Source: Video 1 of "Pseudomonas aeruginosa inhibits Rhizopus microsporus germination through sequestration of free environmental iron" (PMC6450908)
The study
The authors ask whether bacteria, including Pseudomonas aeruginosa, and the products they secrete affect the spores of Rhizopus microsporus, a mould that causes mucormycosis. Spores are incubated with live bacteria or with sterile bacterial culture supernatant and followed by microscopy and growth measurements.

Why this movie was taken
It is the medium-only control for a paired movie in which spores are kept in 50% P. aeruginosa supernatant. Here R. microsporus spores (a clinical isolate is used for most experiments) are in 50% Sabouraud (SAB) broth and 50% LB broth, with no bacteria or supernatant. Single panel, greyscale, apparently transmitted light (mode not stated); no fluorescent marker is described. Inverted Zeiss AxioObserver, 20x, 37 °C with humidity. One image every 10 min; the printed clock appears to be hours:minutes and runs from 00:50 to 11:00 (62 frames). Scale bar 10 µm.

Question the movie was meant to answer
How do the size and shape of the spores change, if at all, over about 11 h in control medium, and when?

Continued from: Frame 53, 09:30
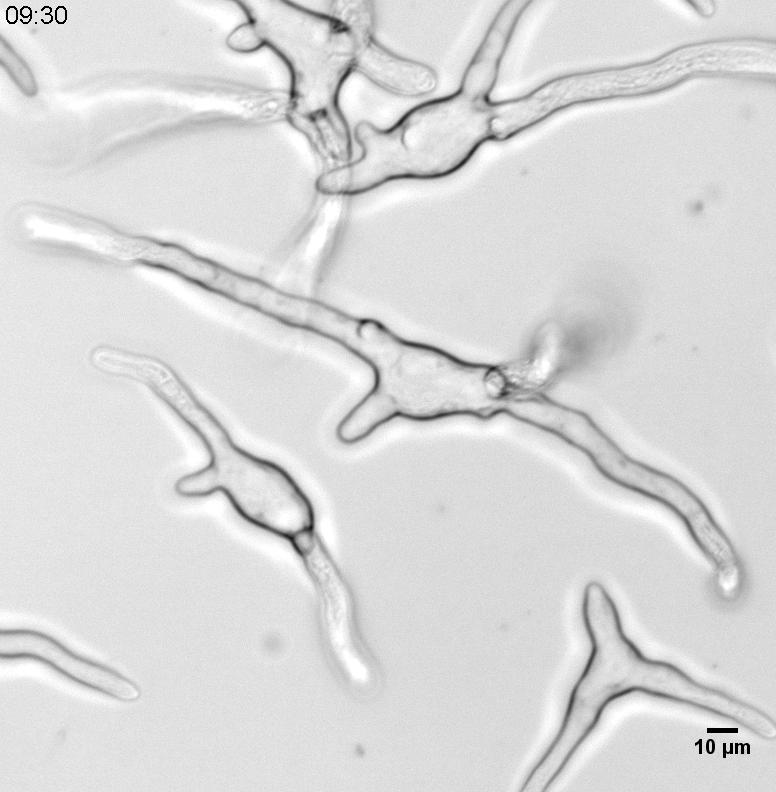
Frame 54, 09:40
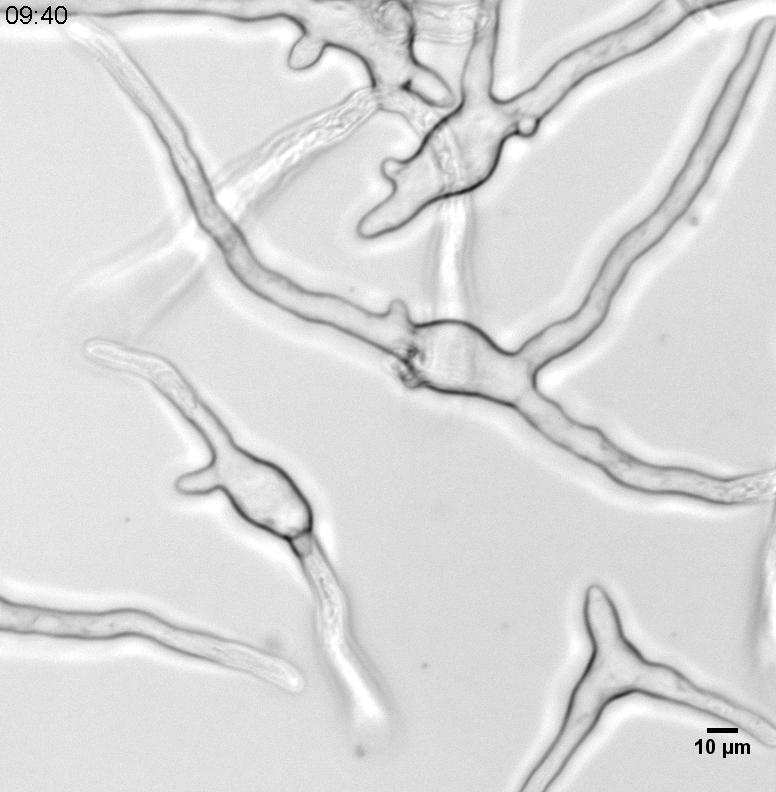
The germlings are still funnelling growth into a few apices, and the former wanderer proves to have a third long hypha. The cell has rolled about a quarter turn on its long axis: the side bud moves from face-on into profile, the broad third arm turns end-on, and the shoulder outgrowth, a blur through 09:30, swings into focus. It now runs at least 125 µm before leaving view. Even at the 2 µm/min of the fast tips, at most some 20 µm could be new, so it had been growing unseen, averaging 1 µm/min or more since it appeared at about 07:40. Supply in this cell is therefore shared among at least three long tips. The side bud remains only about 6 µm tall.

The lemon-shaped germling gives a cleaner comparison, because its body stays put: its newest tube gains about 15 µm, its older prong about 4 µm and its short prong nothing measurable. A third unequal step favours wall supply shifting to the newest apex, though its tip is out of focus. The three-cornered germling's short arm and the uppermost's blunt prongs still stall.

A neighbouring hypha moves in about 50 µm, too far for growth alone, so drift contributes.

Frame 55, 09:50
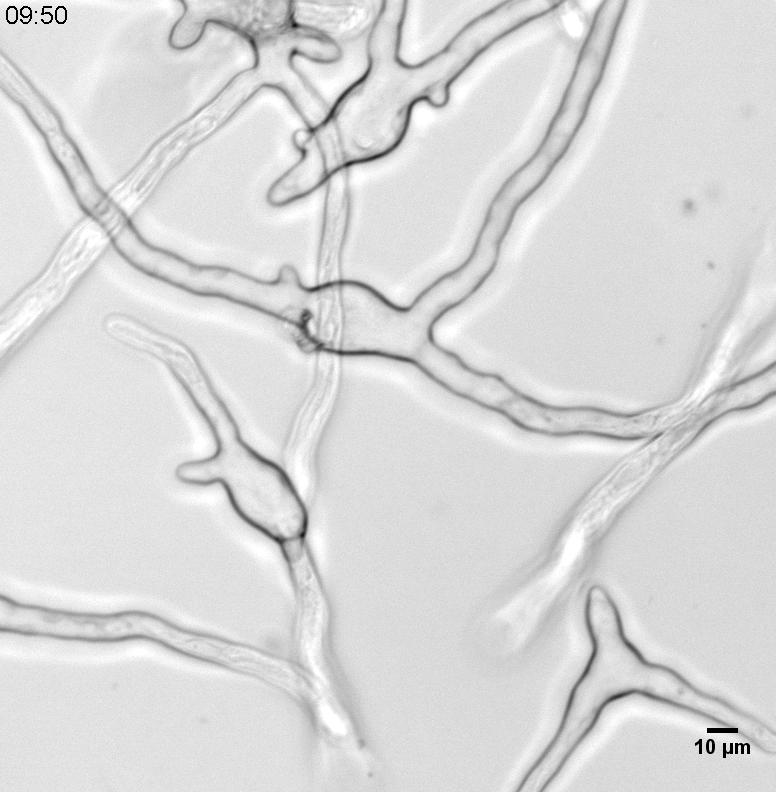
The germlings are becoming a loose network of long, overlapping hyphae, but most fast apices now lie out of view or focus, so little new growth can be measured. The former wanderer, the uppermost and the three-armed germling all shift about 30–40 µm the same way, while the lemon-shaped and three-cornered ones barely move. Overlapping hyphae may be pulling the group along, or the same current may be carrying it.

As the three-armed germling levels into focus, it shows two long tubes, one crossing the former wanderer's body and reaching the lemon-shaped germling. Its short side arms do not visibly lengthen, matching the unequal growth seen elsewhere. Walls remain continuous at the crossings, so fusion is not evident.

The neighbouring hypha on the lemon-shaped germling's side now holds still, and its tip appears to advance about 20 µm, near 2 µm/min, although it overlaps that germling's newest tube. That germling turns slightly; its older prong gains nothing measurable, and overlap prevents a fair test of its newest tube. The blunt prongs and the former wanderer's side bud remain stalled. Another long hypha drifts in, out of focus, beyond the former wanderer.

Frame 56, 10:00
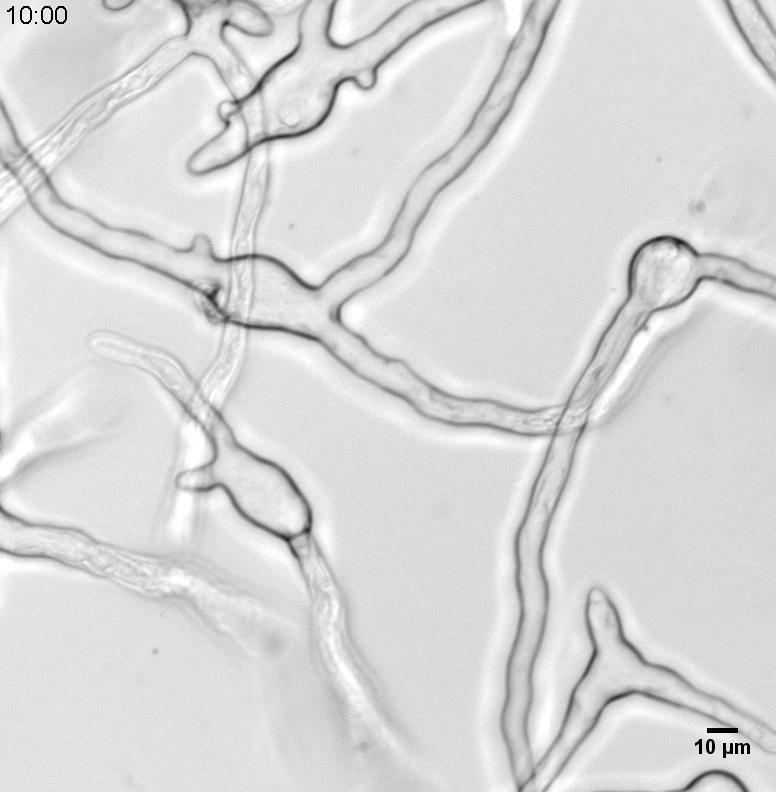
The germlings are building a looser, denser mesh of hyphae, but most change in these ten minutes is passive movement. The former wanderer, uppermost and three-armed germlings shift together again by about 30 µm, while the lemon-shaped and three-cornered ones stay put. Tangled hyphae could couple the moving group, though a current acting on unattached cells still fits.

Another germling settles into focus with a round body about 22 µm wide and two opposite hyphae. One is over 150 µm long, far more than ten minutes of tip growth, so it developed unseen.

The neighbouring hypha slides some 30 µm off the lemon-shaped germling's newest tube, confirming overlap and making my 2 µm/min estimate for its tip unreliable. The uncovered tube runs some 90 µm before blurring, while that germling's older prong gains nothing measurable, consistent with continued supply to the newest apex. The side bud, blunt prong and three-cornered germling's short arm remain stalled, so nearby dominant tips may still be starving them of wall material.

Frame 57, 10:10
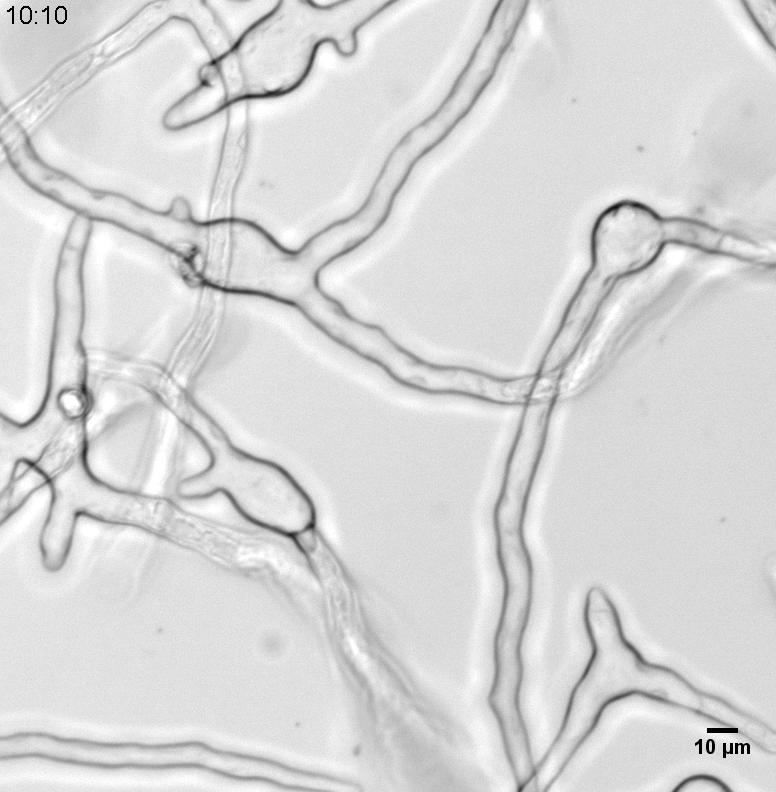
The germlings keep tightening their hyphal mesh, mostly by drift and rotation, so little of this change is new growth. The former wanderer, uppermost and round-bodied germlings shift about 14–17 µm the same way, while the neighbouring hypha slides some 25 µm largely against them and the lemon-shaped and three-cornered germlings stay near their places. One uniform current cannot explain that. The round-bodied germling's long hypha moves with the former wanderer where they cross but barely moves near the three-cornered one, as expected if entanglement couples and restrains cells, though local flow remains possible.

The neighbouring hypha now proves to be one arm of a germling with a broad junction, a short blunt arm and an arm about 80 µm long that reaches the former wanderer. Its unequal arms match the pattern elsewhere, and no fusion is evident. A hypha over 100 µm long also comes into view, too long for ten minutes' growth.

The former wanderer's side bud, the uppermost's blunt prong and the three-cornered germling's short arm remain stalled. Overlap and defocus hide the lemon-shaped germling's tips.

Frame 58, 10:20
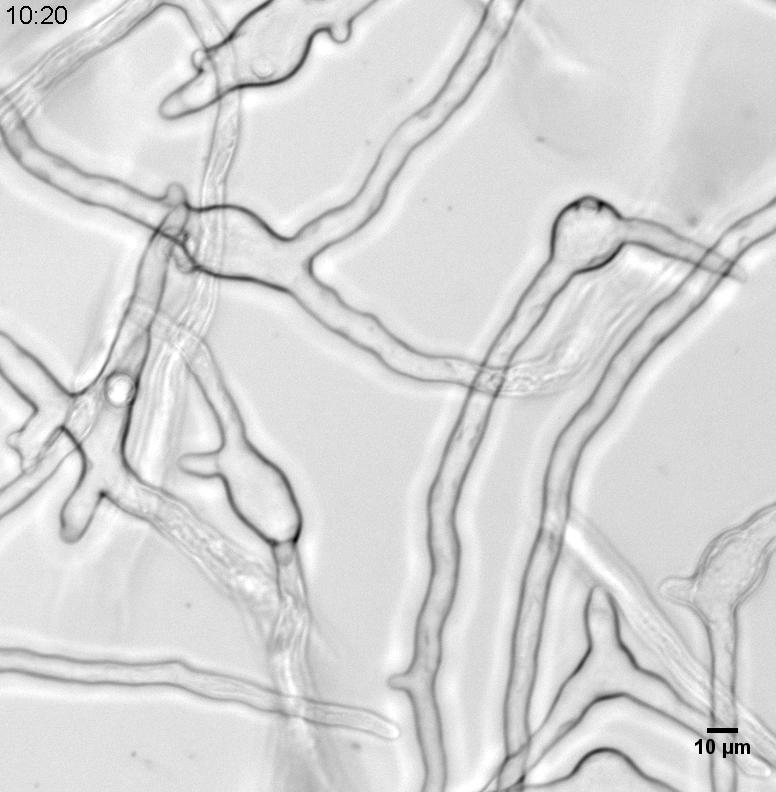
The germlings are still crowding into a loose mesh, and one hypha has probably started a new lateral branch. On the round-bodied germling's long hypha, a slight corner about 140 µm from the body becomes a distinct bud about 8 µm tall. Tip growth well behind the apex would require a new polarity site in the side wall, although the hypha has moved and a roll could have exposed an older bud.

That hypha slides about 16 µm across the former wanderer, which moves only about 6 µm, and swings about 30 µm near the three-cornered germling, so my suggestion that entanglement coupled and restrained it looks weak; local flow fits better.

The neighbouring germling's 80 µm arm slides about 33 µm along the former wanderer and now overlaps it with both outlines intact, so its earlier contact was not fusion. Its length barely changes. The short arms and the former wanderer's side bud remain stalled, while another long hypha and a germling arrive already grown.

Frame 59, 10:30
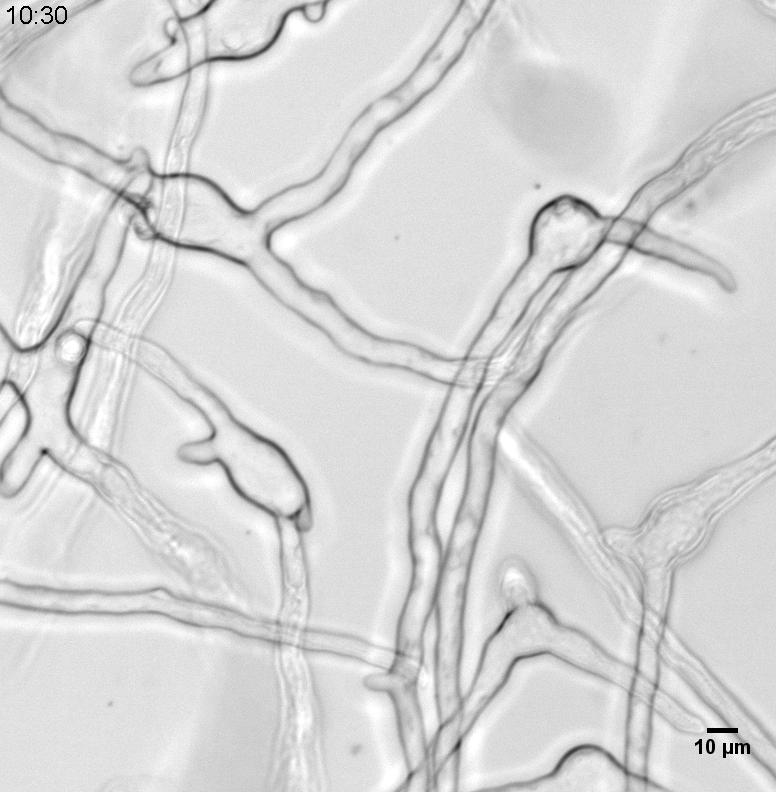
The mesh is mostly being rearranged by drift this interval, but one apex is clearly extending. A long, nearly straight hypha advances about 15 µm beyond a fixed kink in its wall, or 1.5 µm/min. The kink moves with the hypha, so sliding cannot explain the gain, although crossing another hypha partly hides the new tip.

The lateral bud on the round-bodied germling's long hypha also rises, from about 8 to 10–11 µm, at an unchanged distance from the body. That makes a real new branch more likely than an older bud exposed by rolling. That germling's shorter hypha gains at most about 3 µm and the uppermost's blunt prong stays stalled, so growth remains very uneven.

Most cells shift the same way by different amounts: about 7 µm for the round-bodied germling, 14 µm for the former wanderer and 20–30 µm for several others, probably in uneven flow. Another long hypha now lies alongside the round-bodied germling's, with no fusion evident. The three-cornered germling's short arm has tilted out of focus, so its length cannot be judged.

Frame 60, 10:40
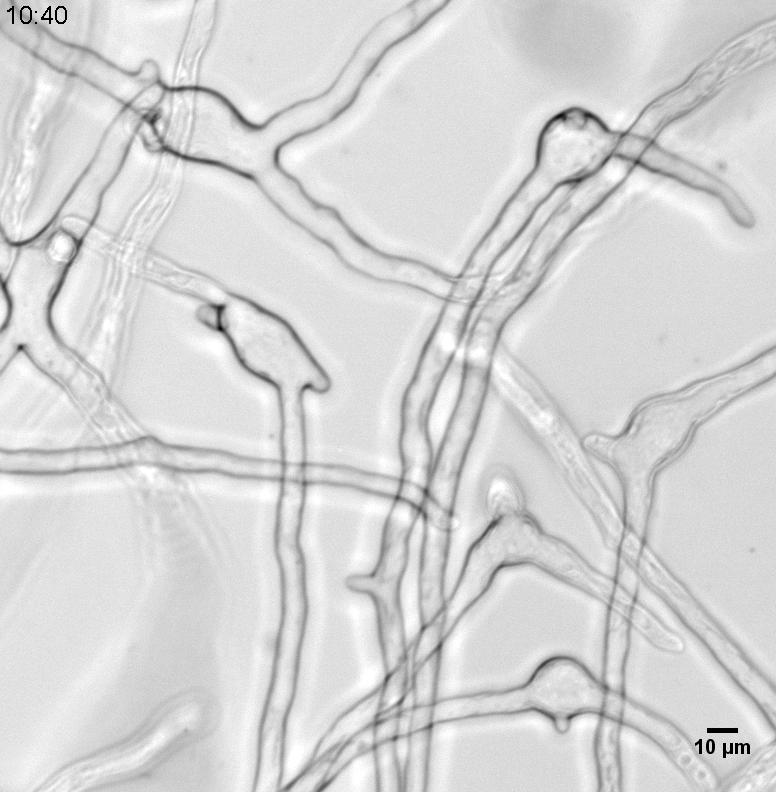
Growth remains confined to a few apices while the mesh around them is carried along. The long hypha with the fixed kink advances about another 14 µm, near 1.5 µm/min again. Its tip now projects clear of the hyphae it crosses, so sustained apical wall delivery is better supported than when overlap hid the end. The round-bodied germling's shorter hypha gains about 6–7 µm, so it is slow-growing rather than stalled, although tilt may exaggerate the step. Its lateral bud stays near 10 µm, so branch outgrowth has not visibly sped up.

The lemon-shaped germling rolls and levels. Its short prong turns end-on, so the dark line now across that base is probably overlapping wall, not a septum, and a small stub beside the newest tube comes into profile. The newest tube itself is at last in focus and runs unbroken for at least 130 µm before leaving view, roughly twice what could be seen at 09:40, while the older prong is only about 60 µm. Tilt may have hidden some of the earlier length, but the newest apex has clearly outgrown the older one.

Most cells shift the same way by 24–35 µm, but the kinked hypha and the lemon-shaped germling move 44–49 µm. The shared part could be flow or stage movement, but the excess shows that these cells still slide freely over their neighbours, with no fusion evident.

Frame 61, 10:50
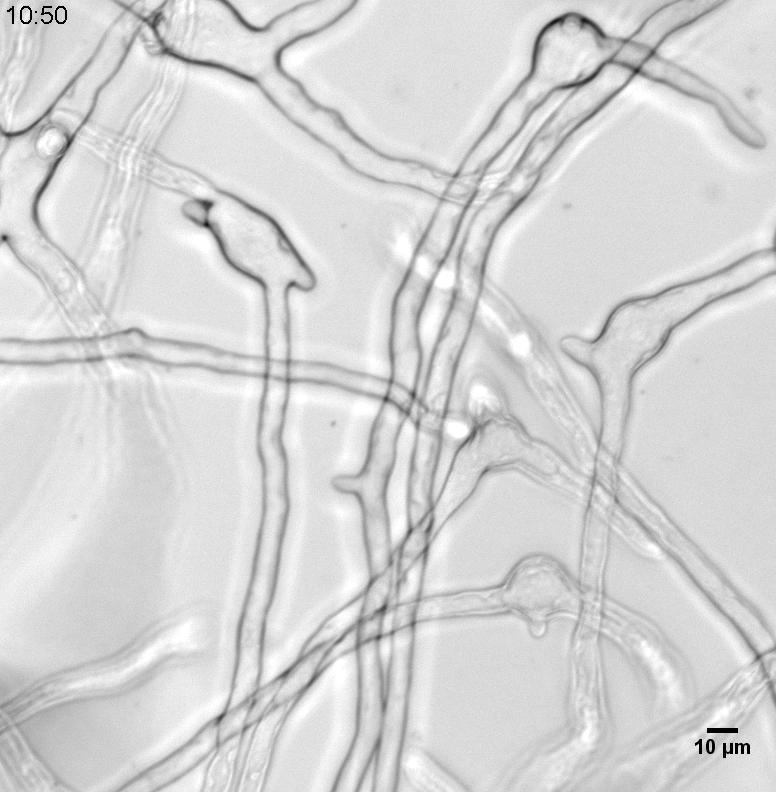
Apical growth continues in a small set of hyphae, while neighbouring arms stay short. The kinked hypha's end lies about 10 µm farther from its kink, somewhat less than the last two steps, but its tip has left focus beside another germling, so slowing is not established. The kink now looks like a small rounded knob, possibly a branch starting from the side wall, though a slight roll could sharpen an older bump. The round-bodied germling's shorter hypha gains another 6–7 µm; a second similar step makes slow extension more likely than tilt alone. Its lateral bud stays near 10 µm. The lemon-shaped germling's long newest tube passes beneath other hyphae and out of view, so its extension cannot be measured, while its small stub stays short. The dark line across that germling's short prong now breaks into two edge marks, further favouring overlapping wall over a septum.

Nearly everything shifts together by 30–36 µm, with much less sliding than before. Stage movement, shared flow or a more entangled mesh could explain this; fusion is still not evident.

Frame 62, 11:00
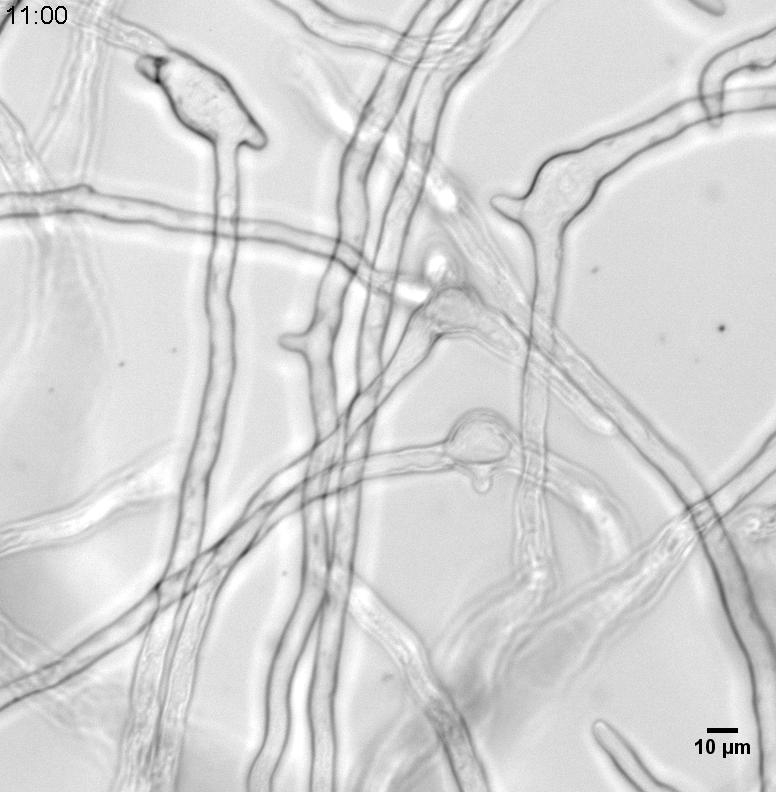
The germlings end the movie as overlapping, mostly septum-free hyphae, with growth still confined to a few apices. Most of the mesh shifts together by about 50 µm, so stage movement or shared flow explains nearly all the change. Relative to that shift, the round-bodied germling's shorter hypha advances about 6 µm, a third similar step, although its body has left view. The kinked hypha gains perhaps 6 µm, but its tip is out of focus. Its kink flattens again, weakening the idea of a new branch there, and the lateral bud stays near 10 µm.

The lemon-shaped germling's newest tube runs continuously for over 140 µm, with its tip hidden under crossing hyphae, while the stub beside it stays short, so one apex has come to dominate that end of the cell.

Control medium therefore supports the full sequence: followed spores swelled to roughly 16–17 µm, polarised between about 04:50 and 06:50, then grew as branching hyphae. Nothing visible in this medium holds spores at the swelling stage.

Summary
*Rhizopus microsporus* sporangiospores germinate by swelling evenly, then directing wall growth to a few sites. At 00:50 they are compact cells about 6–7 µm across. Isotropic swelling is measurable by 02:10, probably driven by water uptake and by wall loosening and synthesis over the whole surface. From about 02:10 all four followed spores grow near-exponentially, doubling in volume about every 60–70 minutes for most of the swelling phase. The one spore followed from the start reaches about 15.6 µm by 06:20, roughly 17 times its first volume if spherical, so biosynthesis has probably joined hydration.

The two larger spores polarise at about 04:50 and 05:20 and the two smaller at about 06:40 and 06:50. Most first make two roughly opposite outgrowths, presumably where secretory vesicles gather. Broad tubes then fork or narrow, and narrow tips accelerate from about 0.14 µm/min before 07:00 to 1–2 µm/min after 09:00. By 11:00 long, branching, mostly septum-free hyphae overlap. Cells drift throughout, so much of the late crowding is arrival and rearrangement, and no fusion is evident.

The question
In control medium, followed spores swell from about 6–7 µm to roughly 16–17 µm while staying round, then elongate and form hyphae. Swelling is already under way by 01:20 to 02:10; it lasts to about 04:40–05:10 in the larger spores and about 06:30 in the smaller ones. In *R. delemar* in Sabouraud broth, swelling from about 5 to 13 µm takes 4–6 h (PMC6158513), a similar course. The 00:50, 05:40 and 09:20 frames show the sequence best, with 05:40 catching both stages together; 10:10 and 11:00 show hyphae.

The movie answers clearly for the sequence and shape, and partly for timing: only four spores were followed, one from 00:50; the first 50 minutes are missing; and drift limits late growth rates to a few tips. It cannot by itself show what bacterial supernatant does.

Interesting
1. Spores that start smaller polarise 80 minutes to 2 h later but at nearly the same size, about 16–17 µm. A size or biosynthesis threshold could trigger polarity. The small spore also gained volume only half as fast before 02:10 and then at the same rate as the others, so later waking contributes. In *Mucor circinelloides*, small spores likewise swell to about the size of large ones before sending out germ tubes (PMC3116813). In the paired supernatant movie the largest spores only reach about 15–16.5 µm by 11:00, without germ tubes, so it does not clearly contradict a threshold. Confidence is moderate with four spores. Sorting spores by size and tracking volume in immobilised cells, at several nutrient levels, would separate these ideas.

2. Some apices race while neighbouring arms stall, as in the lemon-shaped germling from 09:00: by 10:40 its newest tube exceeds 130 µm, its older prong is about 60 µm and two other tips remain stubs. The former wanderer feeds three long tips while its side bud stays near 6 µm. Tips may compete for vesicles in shared cytoplasm. In the non-septate *R. stolonifer* a 500 µm apical region sustains its own growth (PMC7138781), so cytoplasm on this scale can support a tip. The inequality is well supported; the mechanism is a guess. Laser-ablating a dominant tip should release stalled arms, and labelled vesicles would show supply.

3. Broad tips seem to speed up after narrowing, seen in the former wanderer from 07:20 and the three-cornered germling from 09:10. Focusing vesicle delivery on a smaller apex could raise speed without extra supply. Confidence is moderate for the association and low for cause. Imaging vesicles, actin and new chitin in confined germlings, while measuring width and speed, would test the order of events.

